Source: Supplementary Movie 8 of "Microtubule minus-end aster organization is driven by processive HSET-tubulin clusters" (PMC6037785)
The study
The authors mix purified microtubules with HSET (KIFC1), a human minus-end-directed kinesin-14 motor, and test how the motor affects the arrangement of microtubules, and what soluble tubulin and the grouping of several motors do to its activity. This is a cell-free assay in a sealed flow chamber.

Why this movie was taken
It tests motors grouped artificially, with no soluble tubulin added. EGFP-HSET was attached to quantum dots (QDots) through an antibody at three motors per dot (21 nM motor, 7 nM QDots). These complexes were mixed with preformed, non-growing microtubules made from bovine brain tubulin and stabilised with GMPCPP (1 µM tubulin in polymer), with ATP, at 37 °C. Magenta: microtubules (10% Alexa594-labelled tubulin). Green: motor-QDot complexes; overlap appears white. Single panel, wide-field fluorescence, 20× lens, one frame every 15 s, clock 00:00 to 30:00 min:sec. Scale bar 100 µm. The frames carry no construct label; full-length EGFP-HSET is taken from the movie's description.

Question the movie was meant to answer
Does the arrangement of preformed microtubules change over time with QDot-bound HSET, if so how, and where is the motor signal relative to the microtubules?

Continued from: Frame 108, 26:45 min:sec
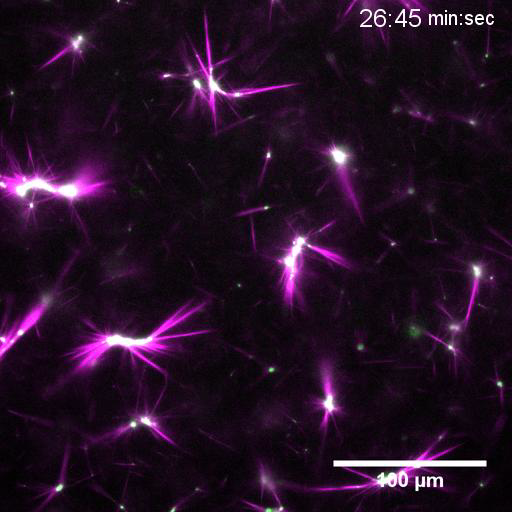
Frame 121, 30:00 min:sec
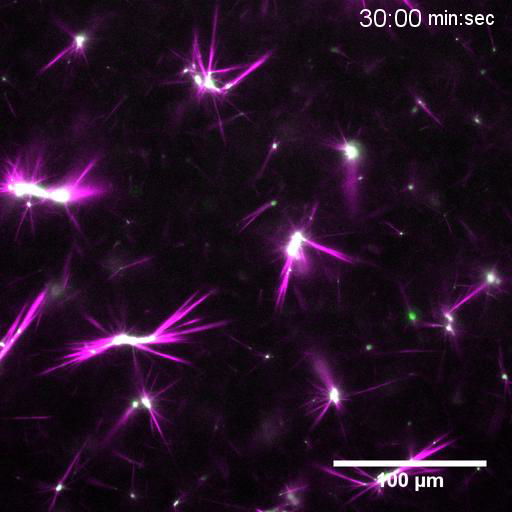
The motor-QDot complexes are probably still compacting the cores and reeling in nearby satellites as the movie ends. At the right cable, the motor spots condense from a column of about 27 µm into one mass of roughly 18 µm, with both legs attached. The left star's two centres close from about 31 to 25 µm as their bridge straightens. At the upper-left knot, the outer motor-tipped bundle draws in from about 31 to 17 µm, while the former tether swings upward. The knot and the oblique bundle's focus nevertheless drift several micrometres farther apart with no tether between them, so that link was not the only thing setting their spacing.

The small focus below the central core approaches from about 53 to 42 µm, mostly between 28:00 and 29:30, with a faint strand between them. The central core stays near 26 µm, supporting a compaction limit.

Over 30 minutes, then, preformed microtubules went from a disordered network to mostly separate, aster-like clusters without filament growth. Motors ended concentrated in the cores, with outer filaments motor-poor. That fits minus-end gathering, but several cores remain elongated and polarity is unmarked.

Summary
HSET heads walk toward microtubule minus ends, but a lone dimer mostly diffuses (PMC13265731). A QDot carrying about three can probably travel and hold several filaments at once, so its stepping slides, zips and gathers them. At 00:00 the microtubules form a disordered network, partly bundled already, with weak, patchy motor signal. By 03:30–09:00 they have been drawn into long branched cables over 100 µm long, with motor signal brightest at some junctions. From about 10:00 to 19:15 the cables shorten and side arms fold inward. Small foci move along bridging strands, and motor patches merge into bright cores with radiating filaments. Long links also part: a short bundle breaks near 12:00, an arc between two large structures is lost by 18:00, the right-hand cable separates from its outer half around 18:30–19:15, and the knot's tether is gone by 24:15. Contraction therefore divides the network. By 30:00 mostly separate aster-like clusters remain, some compact, others elongated or two-centred. With stabilised microtubules and no soluble tubulin, this reflects rearrangement of existing polymer rather than growth. Minus-end gathering is the likeliest mechanism, but polarity is unmarked.

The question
Yes, the arrangement changes: a disordered network (00:00) becomes a connected network of cables (09:00), then contracting, motor-rich junctions (14:15, 19:15), then mostly separate aster-like clusters (30:00). Motor signal starts patchy along bundles and ends concentrated in cluster cores and at one end of some small bundles: the brightest 1% of the field holds about 8% of it at the start and 26% at the end, while outer filaments become motor-poor. The movie answers how the arrangement changes and where the motors go clearly. It answers the wider issue only partly, because it includes no ungrouped HSET or motor-free QDots. In the study's companion movie, ungrouped HSET without soluble tubulin draws GMPCPP microtubules into long bundles and no asters over 30 minutes, which supports grouping as the cause, although that motor was at 100 nM rather than 21 nM. Nor does this movie show minus ends in the cores, and several clusters are not simple radial asters.

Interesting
First, the central core hardly shortens after about 26:45, having lost at most a tenth or so of its length since 24:15, with filaments fanning from both ends. Two opposed minus-end-in arrays may have jammed by crowding or balanced sliding. The slowing is fairly certain, its cause a guess. Polarity-marked microtubules and varied motor density would test this.

Second, the upper-left knot and the oblique bundle's focus separate from about 71 µm (17:45) to 88 µm (22:30) before their tether parts, and drift several micrometres farther after it has gone. Filaments in the tether may slide apart as competing foci pull, so crosslinker strength could set cluster spacing, but the later drift shows other forces also move the cores. The break is fairly certain, the mechanism much less so. Speckle-labelled filaments, laser cutting and different motor numbers per QDot could test it.

Third, several isolated small bundles carry motor signal at one end (17:45, 22:30, 30:00). They may be minimal poles, with motors dwelling at clustered minus ends. The study's single-filament movie supports this: HSET-QDots run one way at roughly 0.1 µm/s and accumulate at one end. An aggregate stuck to an end would still look similar here. I am fairly confident of end-dwelling, less of which end. Single-complex TIRF on polarity-marked microtubules, with an ATPase-dead motor control, would settle it.

